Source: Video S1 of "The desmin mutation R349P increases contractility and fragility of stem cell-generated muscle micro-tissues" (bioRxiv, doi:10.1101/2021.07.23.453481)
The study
The authors grow three-dimensional muscle micro-tissues from satellite cells (muscle stem cells) of wild-type mice and of mice heterozygous for the desmin mutation R349P, and compare their structure and contraction. Cells are mixed with collagen-I and Matrigel and form a tissue around two flexible PDMS pillars (500 µm diameter, 1.8 mm centre to centre). Pillar bending reports the contractile force along the tissue.

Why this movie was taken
It belongs to the electrical stimulation tests, which use brief pulses at 1 Hz (single pulses) and 100 Hz trains (tetanic stimulation). The file's caption is only "Video S1"; that it shows a wild-type tissue is inferred, because the text assigns Videos 2 and 3 to mutant tissues. The order and timing of stimulation and the tissue's age are not stated. Single bright-field panel, no fluorescent marker; the two round objects are the pillars. The printed clock runs from 0:00:00 to 0:00:14, read as about 14 s. Scale bar 250 µm.

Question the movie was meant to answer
How do the tissue and the pillars behave over the recording, and does the tissue's structure change?

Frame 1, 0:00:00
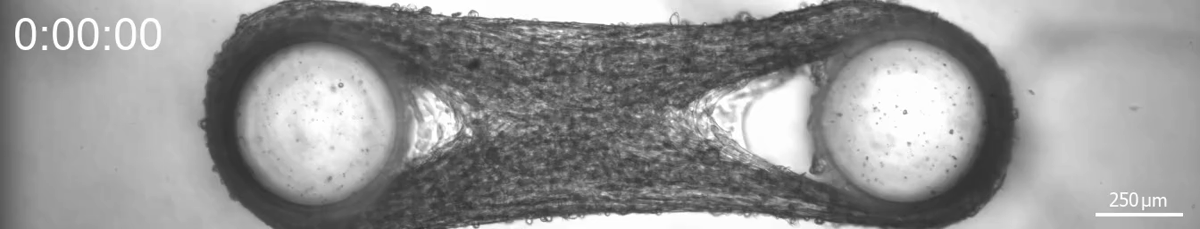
This is a miniature skeletal muscle that satellite-cell progeny have built by compacting a collagen-I and Matrigel gel around two elastic pillars. In such cultures, myoblasts fuse into multinucleated myotubes and assemble sarcomeres. An electrical pulse depolarises their membranes, the sarcoplasmic reticulum releases calcium, and myosin pulls on actin. One pulse gives a twitch; at 100 Hz calcium cannot be cleared between pulses, so twitches fuse into a sustained tetanus. Desmin filaments link neighbouring myofibrils to each other and to the cell membrane, helping the cell carry this load. This tissue, presumably wild type, would be the reference against which the R349P mutant is judged.

The tissue is already compacted and organised along its load axis: dense, fine striations run from pillar to pillar, the free edges bow inward at the waist, and thick bands loop around each pillar as anchorage. That shape indicates standing tension, from the cells and the remodelled matrix. Beside each pillar the bands part around a gap, more open at one end and crossed by thin strands at the other. The body looks continuous, without tears. Bright field cannot separate myotubes from other aligned cells or collagen, and one frame cannot show whether stimulation has begun; these pillar positions are a provisional reference.

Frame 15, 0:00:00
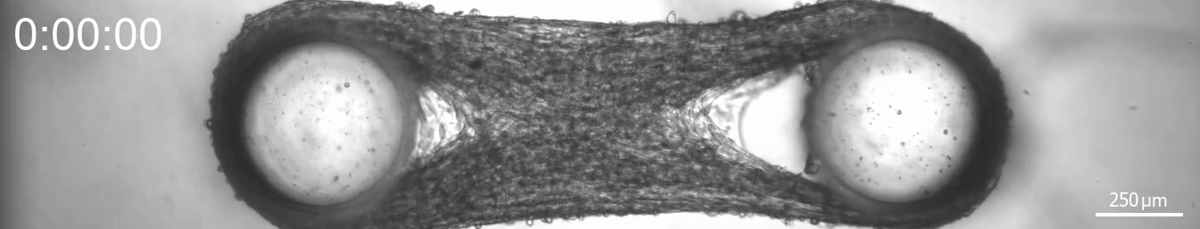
The muscle has begun to contract. For most of this interval both pillars creep outward by about 3 µm each, slowing to a stop; then the tissue abruptly pulls them toward each other, each by roughly 22 µm within two frame steps, under a tenth of a second. Because the pillars move in opposite directions while the middle of the tissue stays nearly in place, this is shortening along the load axis rather than stage drift. The darker, blurred outer rims fit pillars that are tilting as they bend.

So sudden an onset points to myotubes activated together, most likely by an electrical pulse: calcium release lets myosin pull on actin across many fibres at once, far faster than the gel remodelling that built the standing tension. The earlier outward creep looks like the tail of a relaxation, so the recording probably opened after a previous contraction, and the true resting position is where the creep ended, slightly outside the first view. A single twitch and the start of a tetanus look alike here; relaxation or a plateau will tell them apart. The striated body and its loops stay continuous, so the tissue transmits this force without visible tearing.

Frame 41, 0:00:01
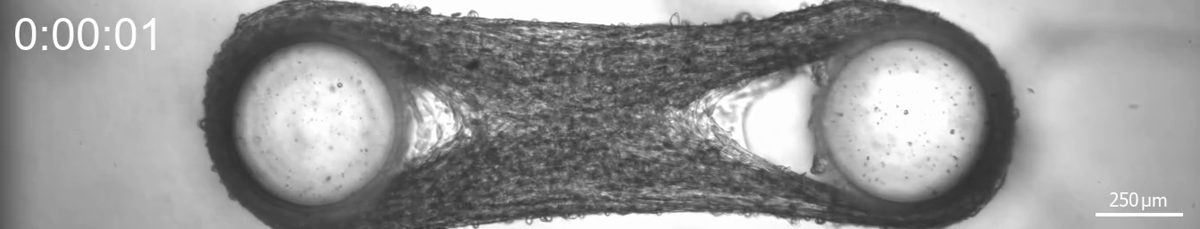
The muscle relaxes, and the elastic pillars spring back and re-stretch it. The myotubes first shorten slightly further, drawing each pillar another 3 to 4 µm inward to a peak of about 25 µm from rest, and stay near that peak only for about a tenth of a second. Both pillars then move apart, fast at first and then slowing to a stop. Each travels back about 25 µm to the position it held just before the pull, so recovery is essentially complete, and the tissue then rests.

This short peak without a lasting plateau favours a single twitch over a sustained tetanus, although a very brief train is not excluded. Underneath, SERCA pumps probably return calcium to the sarcoplasmic reticulum, the thin filaments switch off and myosin cross-bridges detach. The slowing return fits fading force plus damped recoil of tissue and pillars; the movie cannot separate these. Its last part matches the outward creep that opened the recording, which supports an earlier twitch before the first view.

The pillar rims also regain their resting appearance, supporting reversible bending. The striated body, anchoring loops and thin strands beside the pillars remain intact, so one contraction leaves no visible damage at this resolution.

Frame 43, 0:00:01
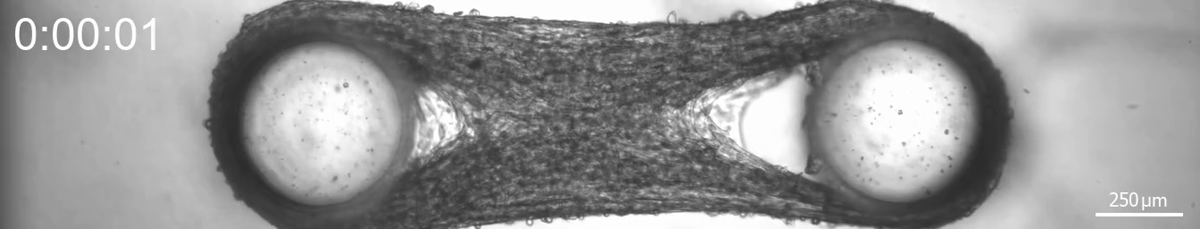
The rested muscle has contracted a second time. Both pillars move inward together, by nearly 20 µm each, over only two frame steps, probably a tenth of a second or less. The middle of the tissue barely shifts, so the pull again runs along the load axis, and the pillars' outer rims darken as they tilt.

A second abrupt pull after full relaxation supports a train of separate twitches, as expected from 1 Hz pulses, although one repeat cannot establish the rhythm or rule out spontaneous contraction. Each twitch probably needs a fresh calcium release, so the myotubes have recovered enough in the pause to be excited again. The excursion is about three-quarters of the first peak, but this pull has probably not peaked, so it says nothing yet about fatigue.

The striated body, anchoring loops and strands beside the pillars move with the load and stay continuous, so a second loading opens no visible tear.

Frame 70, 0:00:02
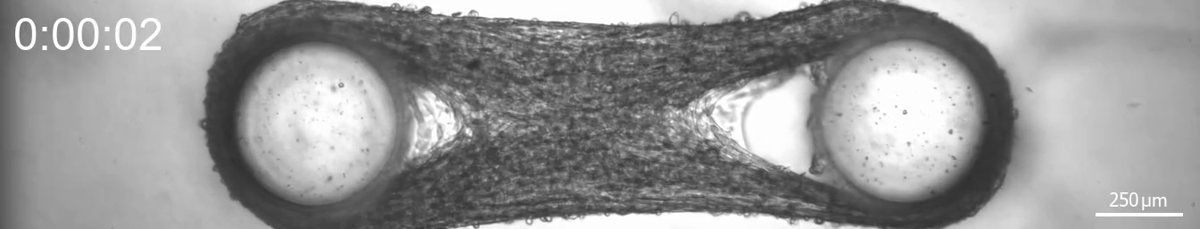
The second contraction peaks and relaxes, confirming it as another twitch rather than the start of a tetanus. The muscle first shortens slightly further, moving each pillar about 7 µm more inward, to a peak of about 25 µm from rest. The elastic pillars then spring back by the same distance, covering most of it quickly before slowing to rest. This closely repeats the first twitch in size and course, so the myotubes show no obvious fatigue or stiffening rest tension after two contractions. Calcium re-uptake by SERCA and cross-bridge detachment probably complete before the next activation.

After a short rest, both pillars edge inward again by only about 4 µm in the current frame. This may be the onset of a third twitch, roughly a second after the second by the coarse clock, which would fit 1 Hz pacing; the next frames must confirm it. Meanwhile the striated body and pillar loops return to their resting arrangement without visible tearing or slippage.

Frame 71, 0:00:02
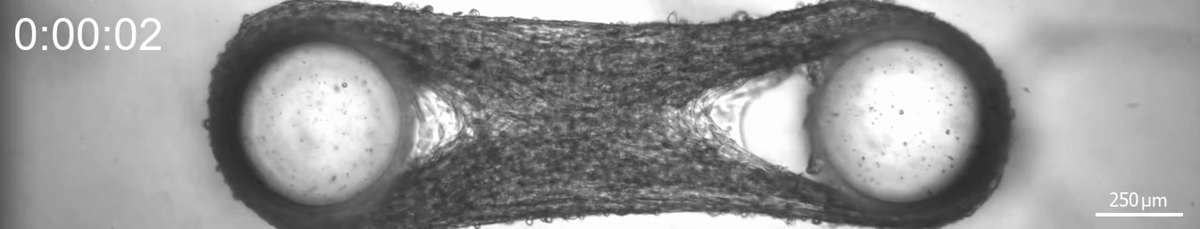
The muscle is now clearly in a third contraction, confirming that the small inward shift seen before was its onset. Both pillars move toward each other by roughly another 10 µm each within this short interval, and the middle of the tissue hardly shifts, so the myotubes are again pulling together along the load axis. Three abrupt pulls about a second apart by the coarse clock, each starting from rest, make 1 Hz pacing the likeliest cause over irregular spontaneous activity, though no stimulus marker is visible.

Early in such a rise, calcium is probably still activating the thin filaments and more cross-bridges are attaching, so force is outpacing the pillars' elastic resistance. The total excursion is still somewhat short of the earlier peaks, but the contraction may not have peaked, so this is not evidence of fatigue. The loops stay seated around the pillars, and the striated body shows no new gap.

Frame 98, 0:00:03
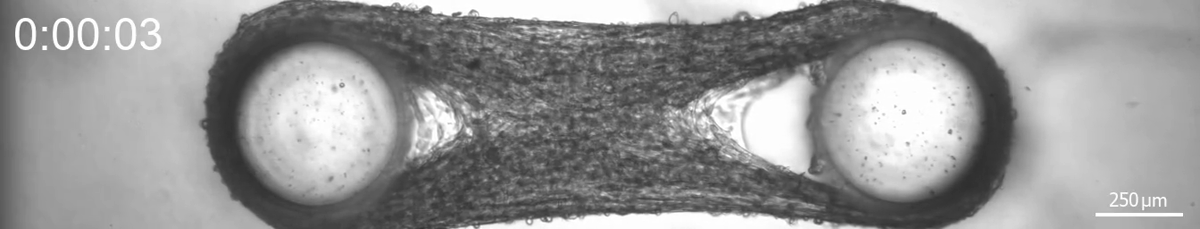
The third contraction reaches its peak and relaxes, completing another separate twitch. The muscle first draws each pillar about 10 µm farther inward, so the smaller excursion seen last was an unfinished rise. The total, about 25 µm per pillar, matches the earlier twitches, giving no sign of fatigue or of force building up between beats. The pillars then spring back, covering most of the distance quickly and the remainder slowly, and rest briefly at their baseline. That full return suggests that calcium is cleared and cross-bridges detach before the next activation, leaving little residual tension to add to the next twitch.

In the current frame both pillars have moved inward again by roughly 7 µm, and their outer rims are beginning to blur as they tilt. This is probably the onset of a fourth twitch, again about a second after the last, which strengthens the case for 1 Hz pacing. The striated body, anchoring loops and strands beside the pillars return to the same arrangement, with no visible tear or slippage.

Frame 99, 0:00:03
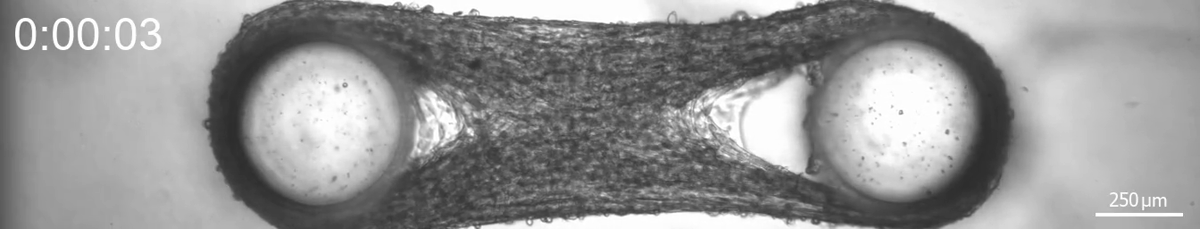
The muscle is now in a fourth contraction, confirming that the small inward shift in the previous frame was its onset. Both pillars move toward each other by roughly another 10 µm each, while the striated middle stays nearly in place and the far pillar rims darken as they tilt, so the myotubes are again shortening together along the load axis. The total excursion, about 15 µm per pillar, is still below earlier peaks, but this probably catches the rise, when cross-bridges are still attaching, so it cannot be read as weakening.

Four separate pulls roughly a second apart are hard to explain by irregular spontaneous activity and fit 1 Hz pacing, with each pulse probably triggering one calcium release. The loop moves with its pillar rather than sliding over it, and the body and the strands bordering the gaps remain continuous, so the anchorage is still transmitting force without visible damage.

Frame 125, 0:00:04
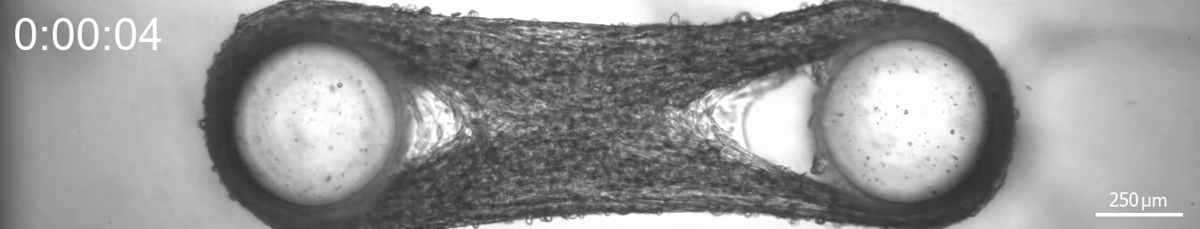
The muscle completes its fourth twitch and returns to rest. The myotubes first shorten a little further, drawing each pillar roughly 9 µm more inward, so the smaller excursion in the previous frame was indeed an unfinished rise. As force falls, the bent pillars re-stretch the tissue: each moves outward by about 25 µm from the peak, most of it early, then slows and stays still through the last part of the interval.

The pillars hold no sustained plateau, and the amplitude and fast-then-slow return repeat those of the earlier beats. Four twitches of almost identical size therefore show neither fatigue nor force summation. Complete relaxation before the next pull is what single pulses at 1 Hz should allow, probably because SERCA has cleared the calcium and the cross-bridges have detached. No fifth contraction has begun.

The striated body, pillar loops and thin strands beside the gaps regain their resting arrangement, so the tissue's deformation is reversible, without visible tearing.

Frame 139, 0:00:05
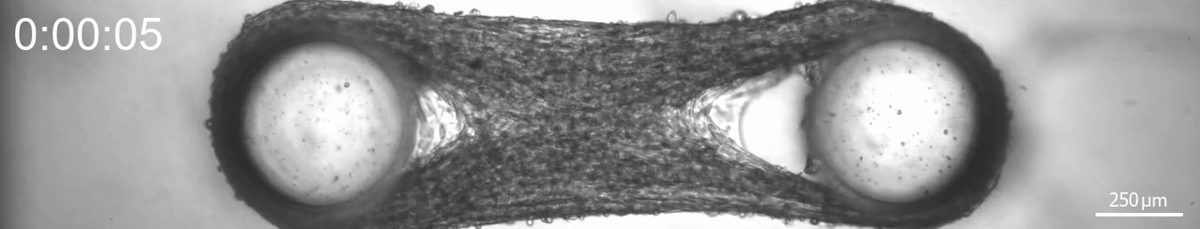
The muscle fires a fifth twitch and is activated again before it has fully relaxed, a departure from the earlier beats. Both pillars are first drawn inward together by about 25 µm each, matching earlier peaks. Then they drift outward, but when they are still roughly 8 to 9 µm short of rest, they reverse and are pulled in about another 13 µm, which is where they now stand. This new activation begins a little under half a second after the fifth twitch, so the steady 1 Hz rhythm no longer holds. A switch to faster stimulation is likely, though an extra spontaneous beat is possible.

Calcium is probably still being pumped back into the sarcoplasmic reticulum, and some cross-bridges are still attached, when the new release arrives, so this pull starts from residual tension and its force can add to what remains. Whether it ends as another twitch or fuses into a tetanus depends on how the pull continues. The striated body and pillar loops carry the closer-spaced loading without visible tearing.

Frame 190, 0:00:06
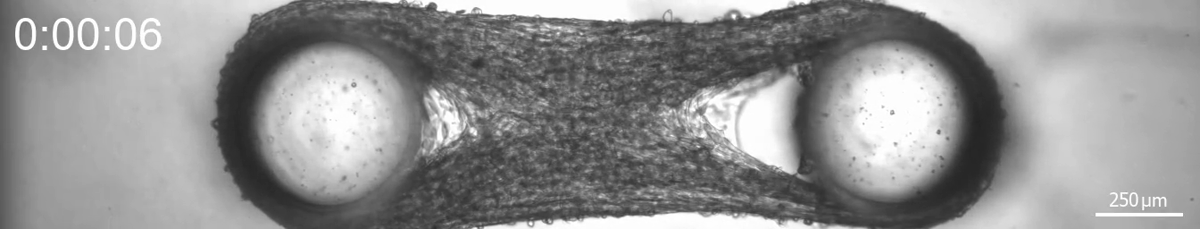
The muscle is now in a sustained contraction, its first in this movie. The myotubes draw each pillar about 22 µm farther inward, most of it within the first few tenths of a second and the rest as a slowing creep over about a second. They then hold both pillars level, with the outer rims staying dark as the pillars remain tilted. The early reactivation has therefore grown into this hold rather than ending as another twitch.

A smooth plateau without visible relaxations fits a fused tetanus, most likely driven by the 100 Hz train. Calcium probably enters the cytosol faster than SERCA can clear it, keeping the thin filaments switched on while cross-bridges cycle and keep stretching the series elasticity. Each pillar sits about 43 µm in from rest, roughly 1.7 times the twitch peaks of about 25 µm, so force has summed.

The hold shows no sag so far, and the striated body, loops and gap-side strands bear this larger load without visible tearing or slippage.

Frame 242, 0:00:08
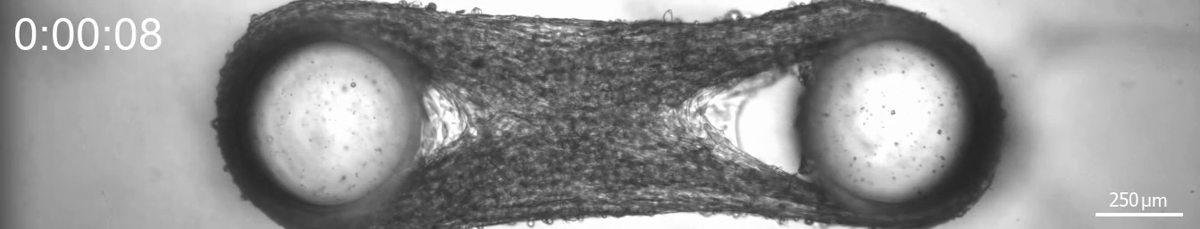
The muscle keeps its tetanus up through this whole interval, adding about another 2 s by the clock, but the hold slackens very slightly. The pillars stay bent with their outer rims still dark, while each eases outward by about 2 µm, roughly 5% of its excursion, so the myotubes' force almost balances the pillars' elastic recoil.

This steadiness is not inactivity. Cross-bridges are probably still cycling and using ATP while repeated calcium release keeps the thin filaments switched on. So small and smooth a sag argues against activation failing in many fibres; it could reflect the first fatigue, or slow creep of matrix and pillars. Any ripple at 100 Hz would be too fast for this frame rate. The hold still fits a 100 Hz train best, but only prompt relaxation would argue against a contracture, in which calcium stays high without stimulation.

The striated body, pillar loops and thin strands bordering the gaps keep the same arrangement, so sustained load opens no visible tear and causes no slippage.

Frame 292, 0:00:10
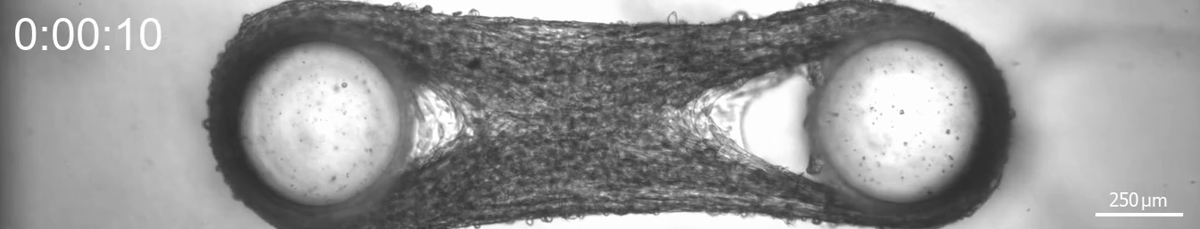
The muscle holds its tetanus for most of this interval, then abruptly begins to relax near the end. The pillars ease outward by only about another micrometre until roughly the last quarter of a second. Both then spring outward together by about 26 µm each, re-stretching the tissue, and their dark outer rims narrow as they straighten. They are still about 14 µm short of rest.

The contraction lasted about five and a half seconds by the coarse clock, and from its peak to this release it lost only about 3 µm of some 43 µm, so the myotubes sustained activation with little sign of fatigue. The prompt, synchronous release favours the end of a 100 Hz train over a contracture: once pulses stop, SERCA can probably outpace calcium release, thin filaments switch off and cross-bridges detach. No stimulus marker confirms this.

The striated body, pillar loops and gap-side strands recoil together, without visible tearing. Whether the tissue regains its full resting length remains to be seen.

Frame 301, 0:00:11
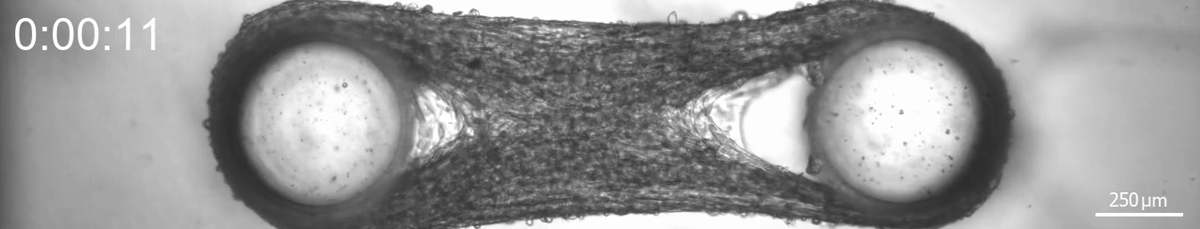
The muscle continues to recover from the tetanus and then appears to contract again. Both pillars keep creeping outward, but more slowly: each moves about another 9 µm, the tail of the fast recoil seen before. As remaining cross-bridges detach, the last force fades and the pillars re-stretch the tissue toward its resting length, though each is still about 5 µm short. That release strengthens the case against a contracture and leaves only a small residual shortening at this point.

At the very end both pillars reverse together, moving inward by roughly 10 µm each, nearly all of it in one frame step. This is probably the onset of a new twitch, since opposite movements exclude drift, but it cannot identify the stimulus. If confirmed, the myotubes are excitable again about half a second after a tetanus of more than five seconds. Its peak will show whether the response is fatigued or potentiated.

The striated body, loops and gap-side strands remain continuous.

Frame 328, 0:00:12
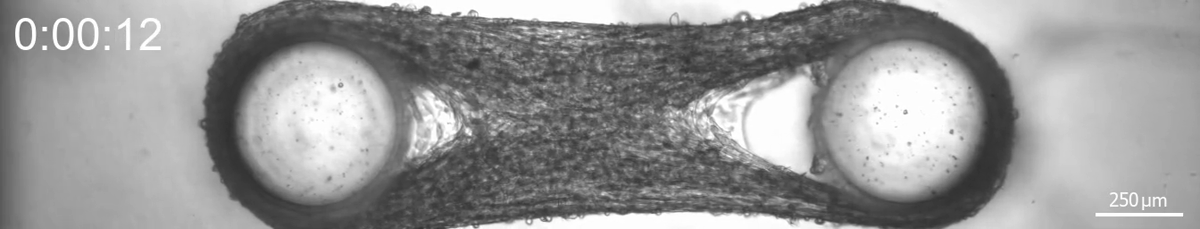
The muscle peaks and relaxes from its brief post-tetanus contraction, confirming that the inward reversal was the onset of a separate twitch. The pillars move about 3 µm farther inward, then spring outward together by roughly 16 µm each. Most of that return comes within the first third of the interval, and the rest is a slow creep. The far rims narrow as the pillars straighten, and no further pull follows.

The myotubes were therefore excitable again soon after a tetanus of more than five seconds. They also switched off promptly, so calcium was probably re-sequestered and the cross-bridges detached. The pull, about 13 µm from where it started, is only about half of the 25 µm pre-tetanus twitches. It began while the tissue was still partly shortened, but even measured from full rest its peak lies at about 18 µm, so potentiation is unlikely and depression probable. The return exceeds the pull by about 3 µm, because the tissue is also losing residual shortening from the tetanus; each pillar ends about 2.5 µm short of its earlier rest.

The striated body, pillar loops and gap-side strands remain continuous, without visible tearing or slippage.

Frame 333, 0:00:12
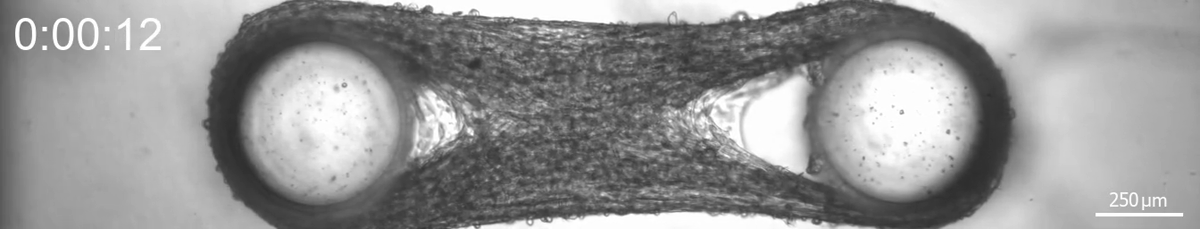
The muscle twitches again and is just starting to relax. Both pillars move inward together, mostly within two to three frame steps (about a tenth of a second). They peak at about 15 µm each, then move back outward by only a few micrometres, while the middle of the tissue stays nearly still.

This beat starts from a settled position, so the amplitude is clearer than in the previous one: about 40% smaller than the pre-tetanus twitches of about 25 µm. Even adding the 2 to 3 µm by which the tissue began short of rest, the peak falls well below theirs. That argues against post-tetanic potentiation and suggests depression, perhaps from less calcium released per pulse or less calcium-sensitive, fatigued myofilaments, both known causes of weakness after exercise [PMC7749611]. Fewer responding myotubes or a changed stimulus are also possible. The peak also comes sooner after onset than before the tetanus, as expected if activation is briefer.

The return of separate beats probably reflects resumed single pulses. The striated body, pillar loops and gap-side strands stay continuous, so a visible tear does not explain the weaker pull.

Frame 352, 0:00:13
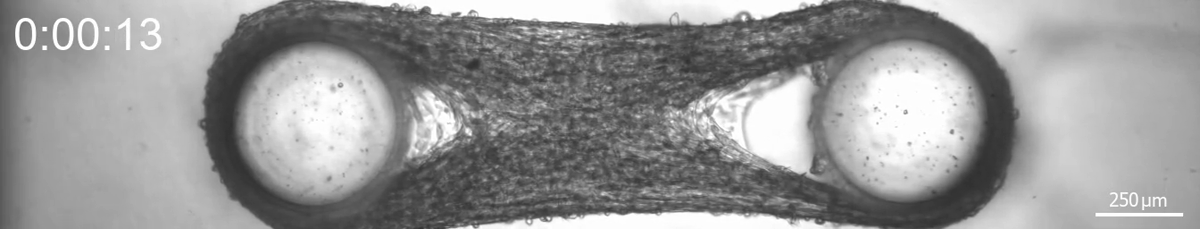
The muscle completes this smaller twitch and settles back to rest. Both pillars spring apart by about 12 to 13 µm each, re-stretching the tissue. About half of that return comes within the first tenth of a second or so; the rest slows to a very slow creep, with no new pull.

Together with the few micrometres already recovered, the recoil slightly exceeds the inward pull, so this beat adds no residual shortening and the tissue is still shedding what the tetanus left; each pillar is now about 2 µm short of its pre-tetanus rest. The peak stays well below the earlier twitches of about 25 µm. The fall to half of the peak takes about 0.14 s, against about 0.2 s before the tetanus. Since marked fatigue often slows relaxation in skeletal muscle, calcium re-uptake and cross-bridge detachment are probably not grossly impaired. A smaller and shorter twitch is what less calcium released per pulse would produce; fewer responding myotubes or a weaker stimulus could also reduce the pull, and the movie cannot separate these.

The striated body, pillar loops and gap-side strands recoil together without visible tearing or slippage.

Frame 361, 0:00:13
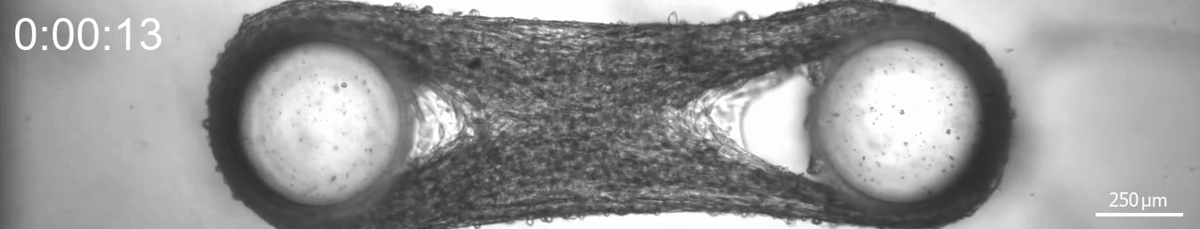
The muscle twitches again and has just passed its peak. After resting through the first part of the interval, the myotubes pull both pillars inward by about 16 µm each within roughly a tenth of a second. The pillars then turn back by about 4 µm, so this frame catches the start of relaxation.

The pull closely matches the previous beat and comes about a second later by the coarse clock, supporting resumed 1 Hz single pulses. Starting from a settled position, it again falls well short of the pre-tetanus twitches of about 25 µm. The weaker response is therefore reproducible, and residual shortening at the start, now under 2 µm per pillar, cannot be its main explanation. Persistent depression, probably from less calcium release or less responsive myofilaments, fits better than potentiation, but a changed stimulus remains possible.

The striated body, pillar loops and gap-side strands move together without visible tearing or slippage.

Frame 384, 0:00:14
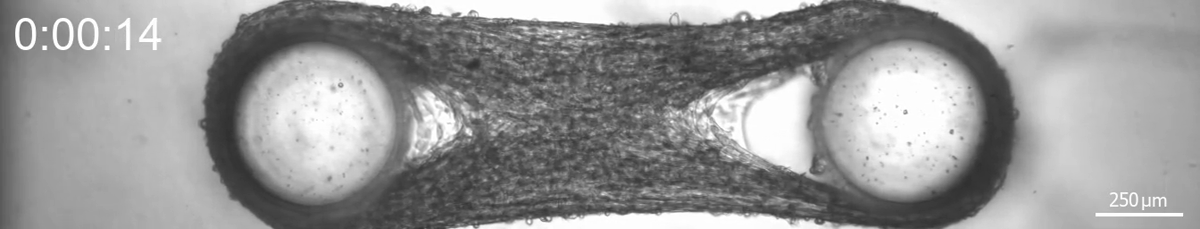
The muscle completes this twitch and returns to rest. As cross-bridge force falls, the elastic pillars move apart by about 12 µm each, roughly half of it within the first tenth of a second, then slow almost to a stop. With the few micrometres already recovered, this recoil roughly matches the inward pull, so the beat leaves no new residual shortening; each pillar settles 1 to 1.5 µm short of its pre-tetanus rest. The main fall is again quicker than before the tetanus, so calcium re-uptake and cross-bridge detachment remain effective although the twitches are weaker and briefer. In the current frame both pillars edge inward by about 1.5 µm, possibly the onset of another twitch.

So far the myotubes have given separate twitches, one fused, larger contraction of more than five seconds, then smaller twitches, a sequence best explained by 1 Hz pulses, a 100 Hz train and resumed 1 Hz pulses. Depression after the tetanus is likely, but a changed stimulus is not excluded. The tissue's structure has deformed almost fully reversibly: the striated body, pillar loops and gap-side strands stayed continuous. Bright field cannot exclude sarcomere or membrane damage.

